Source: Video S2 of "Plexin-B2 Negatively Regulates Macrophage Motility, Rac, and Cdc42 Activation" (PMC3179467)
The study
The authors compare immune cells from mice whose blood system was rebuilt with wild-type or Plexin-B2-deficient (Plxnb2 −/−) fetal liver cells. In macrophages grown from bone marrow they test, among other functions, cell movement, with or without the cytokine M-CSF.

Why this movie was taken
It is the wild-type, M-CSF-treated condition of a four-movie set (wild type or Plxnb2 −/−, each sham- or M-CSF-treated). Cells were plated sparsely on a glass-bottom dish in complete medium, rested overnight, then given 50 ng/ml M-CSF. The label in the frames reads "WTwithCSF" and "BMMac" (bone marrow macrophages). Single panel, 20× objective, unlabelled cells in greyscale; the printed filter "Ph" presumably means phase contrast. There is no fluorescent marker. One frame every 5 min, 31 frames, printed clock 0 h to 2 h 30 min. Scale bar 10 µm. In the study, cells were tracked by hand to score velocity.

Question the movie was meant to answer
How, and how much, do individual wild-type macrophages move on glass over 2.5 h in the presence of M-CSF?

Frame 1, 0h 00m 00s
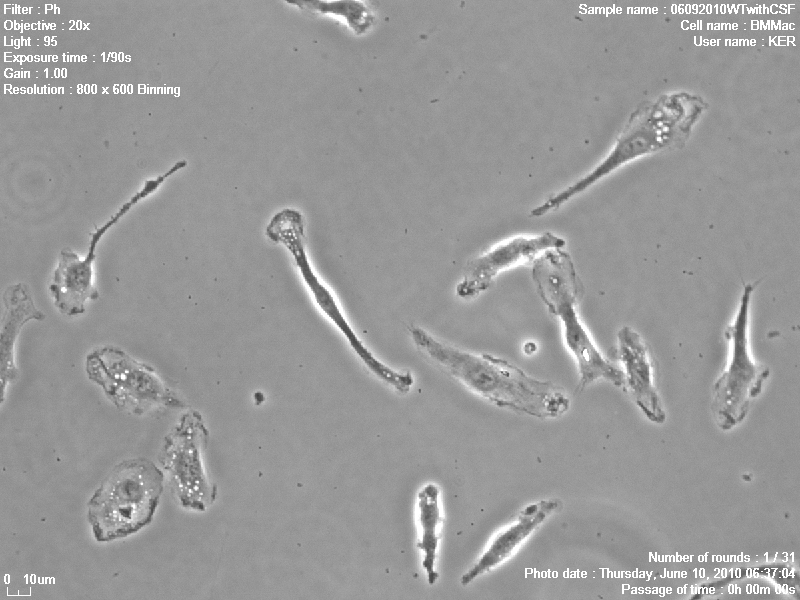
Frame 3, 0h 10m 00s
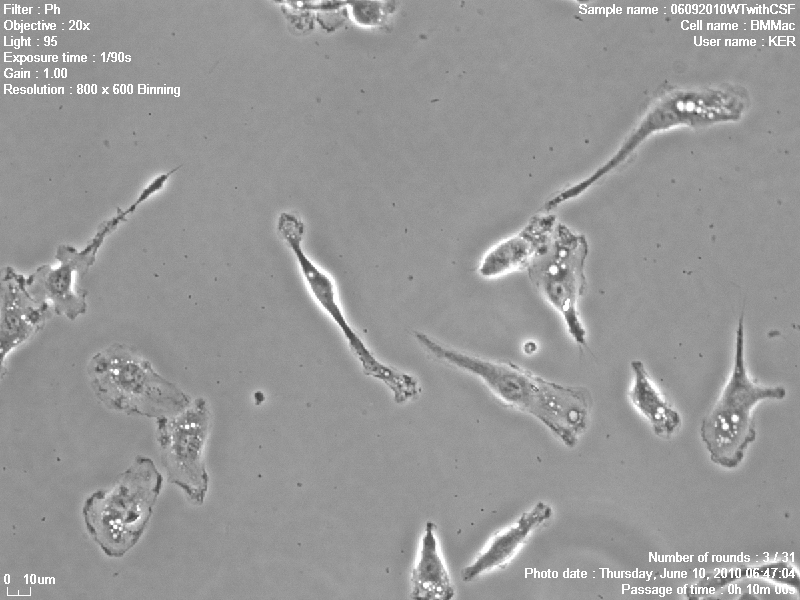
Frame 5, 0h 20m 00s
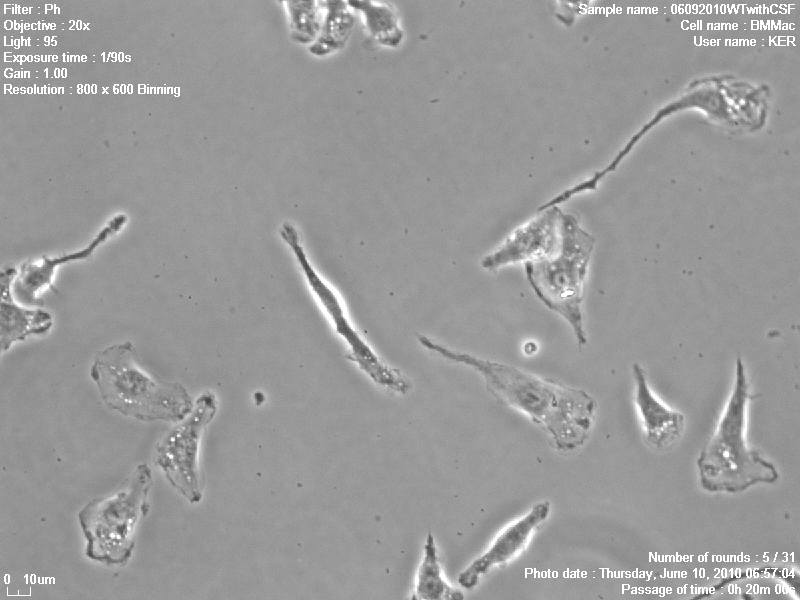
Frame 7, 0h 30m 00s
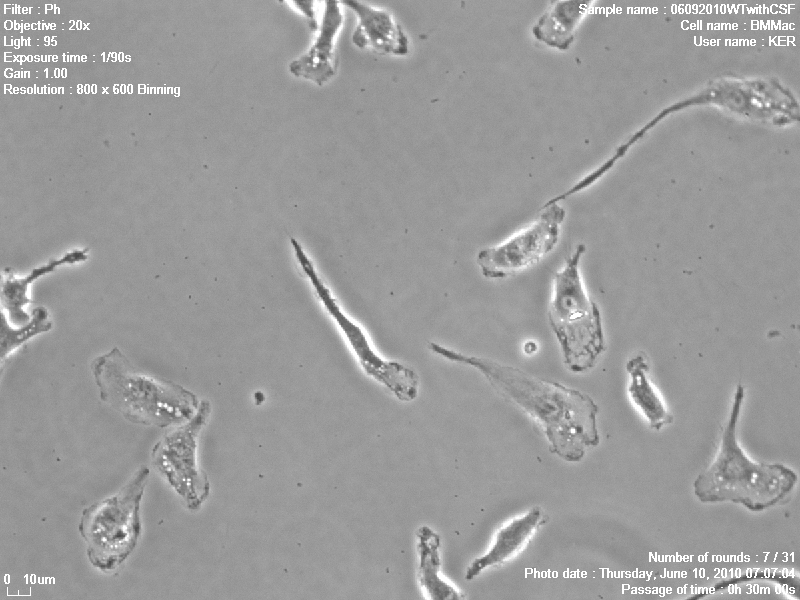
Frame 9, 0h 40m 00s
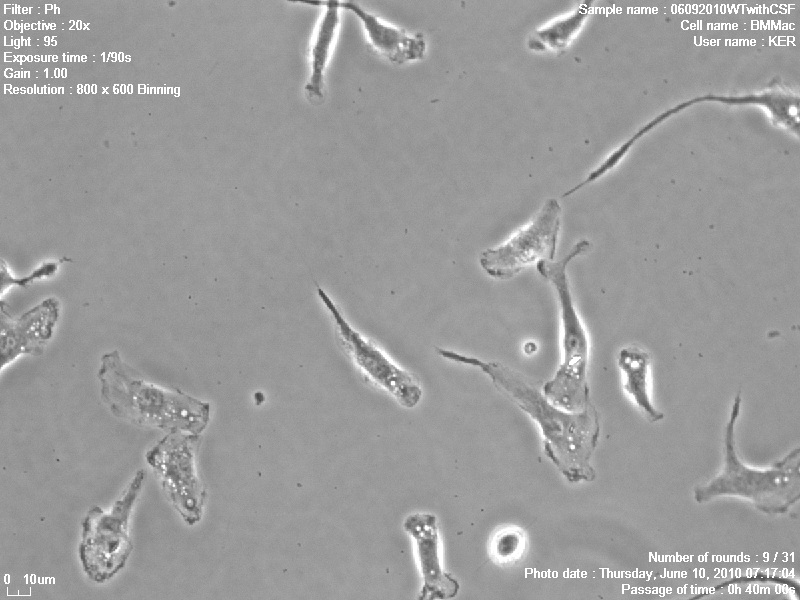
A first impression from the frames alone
Long-lived refractile inclusions act as natural cell labels and support real passage of one macrophage across the other. The notes treat bright bodies broadly as vesicles, plausibly macropinosomes. The crossing cell, however, carries an angular, saturated inclusion next to its nucleus in nearly every frame where that region is in view, while round vesicles around it come and go. The partner carries a smaller, diamond-like one for much of the movie. Such persistence and shape suit an ingested particle, crystal or residual body better than a macropinosome (inference). The large inclusion starts above the partner's strand, reaches the crossing at about 1h20-1h25, and then lies below it beside a nucleus, so the cell body crossed and the lobe was not simply a branch of the partner. By eye it advances at roughly 1-1.5 µm/min from about 0h45 to 1h30 without an obvious pause at the crossing, although the front had stalled at the partner's edge until 1h05. The bulky contents therefore probably kept moving up to and through the contact.

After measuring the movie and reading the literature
Particle inside a macrophage proves it crossed another
In one pair of macrophages, a bright rigid particle beside one nucleus and a smaller one beside the other act as name tags for about five and a half hours and show that one cell's body really passed across a thin process of the other.

Where two unlabelled macrophages overlap, did one cross, or did a lobe just grow from the other? What cannot be tested here comes first: there is no stain, polarised light or depth, so what the particles are, and which cell was on top, stay open. The evidence is one pair and one passage.

Each cell carries its own tag. One has a large bright body, about 6 by 2 µm, beside a nucleus with one round nucleolus; the other has a much smaller angular body beside a nucleus with bar-shaped nucleoli. The large one is visible in 31 of 31 frames, with area varying by 13% through frame 23, although its outline becomes blockier later. Round vesicles nearby vary from none to six per frame.

The strongest support came from the sham movie, S1. It is the same field filmed just before S2: background matches at one shift far above unrelated pairs. Both particles are already there at its start. They therefore last about five and a half hours, if identity holds across a 27-minute gap. Solid or undigested cargo is the likeliest reading. A third cell carries a dark triangular particle, which makes swallowed debris plausible; a protein crystal or unusual vesicle is not excluded.

The passage is real for this pair. The large particle crosses the partner's strand at 1h15-1h25, its nucleus follows by about 1h30, and the partner keeps its own nucleus and particle. Mean advance is 1.16 µm/min, as the first reader said. One step at the strand is slow, 0.45 µm/min, but 8 of 30 steps are equally slow, so contact neither clearly slowed the cell nor clearly left it unaffected. Nucleus and particle move apart before the strand is reached, so that too is not specific.

When the cell reversed in S2, the particle first trailed (3 intervals) and then led (16). S1 speaks against a rule: 6 of 8 moving intervals had it to the side.

The source passages and Figures 5-8 report velocity, signalling, uptake and wound closure, not inclusions or crossings. Nuclear retention of large phagosomes in macrophages is known; cargo has been followed through division; walk-past is a known collision outcome. What is left as new is modest: natural particles identify two cells and prove one crossing. Crossings of processes also appear by eye in both knockout movies, one each. Users should know that the wild-type sham and M-CSF movies show the same cells in sequence.

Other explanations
1. Lower lobe was a branch of the partner. For: in frames 15-16 the lobe appears before any nucleus arrives. Against: nucleus and inclusion enter it by frames 18-19 and the cells part, each with its own nucleus and inclusion. About 3%.

2. Inclusion exchanged, or lost and re-formed. For: 5 min gaps; frame 16 merged with glare. Against: steady size, S2 steps at most 2.7 µm/min, 7-13 µm from the same nucleolus throughout, partner keeps its own. About 2%.

3. Persistent macropinosome, lipid droplet or cluster of vesicles. For: saturated like vesicles, so brightness cannot discriminate; blocky after frame 24. Against: elongated, angular, dark-rimmed, hours long while round-vesicle number nearby varies. About 12%.

4. Endogenous protein crystal such as Ym1. For: mouse crystals occur as needles and plates in macrophage-rich inflamed tissue (PMC10945506). Against: described chiefly in lung with type 2 inflammation. About 10%.

5. Swallowed debris, dead-cell remnant or fragment. For: a third cell in the same field carries a dark triangular particle in most sampled frames. Most likely identity, about 70%; not tested.

6. Optical dust or halo artefact. Against: moves with the cell while the reference ring is fixed. Under 1%.

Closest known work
Nearest: PMC5719076 (opened). In macrophages, 3 µm phagosomes go persistently to the nucleus while 1 µm ones mostly leave again. Same: a large body rests beside the nucleus. Differs: added beads, minutes, no crossing. What is left as new: an unplanned inclusion used to identify two unlabelled macrophages for hours and to prove one passage.

PMC2535564 (opened): ingested beads and yeasts followed by time-lapse through division of macrophage-like cells. Same: cargo traced to single cells. Differs: division, not contact.

PMC4398973 (opened): Drosophila macrophages overlap lamellae, then repel. Differs: repulsion, not passage.

PMC5161303 (opened): collision outcomes on stripes include walk-past (about 2% in neural crest, cited there). Differs: side by side on narrow stripes, not across a process.

PMC9179490 (opened): states that in slow macrophages the MTOC often lies ahead of the nucleus. Bears on the added axis idea only; no centrosome is visible here.

PMC10945506 (opened): Ym1 crystals, a possible identity only.

PMC3773336: search result only, not opened.

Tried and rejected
- First detector failed its positive control (missed the visible S2 inclusion) and was dropped. The replacement recovers it in 21 frames of S2 and 25 of S1; the longest other track is 6 frames (S1). It cannot see bodies as small as the partner's, so absence in the knockout movies says nothing about genotype.
- Backward tracking lost the inclusion at S1 frames 26-30; it is visible there by eye.
- A pause or stretching caused by the crossing: I first favoured this; a check (8 of 30 steps equally slow) and the early start of stretching (frame 13) do not support it.
- A fixed nucleus-inclusion axis as a rule: not supported in S1.
- Raw end-frame correlation S1-S2 gave 0.04 because the field is shifted; shift-corrected matching worked.
- Four searches on macrophage contact and crossing gave no direct match; the search covers titles and abstracts only.

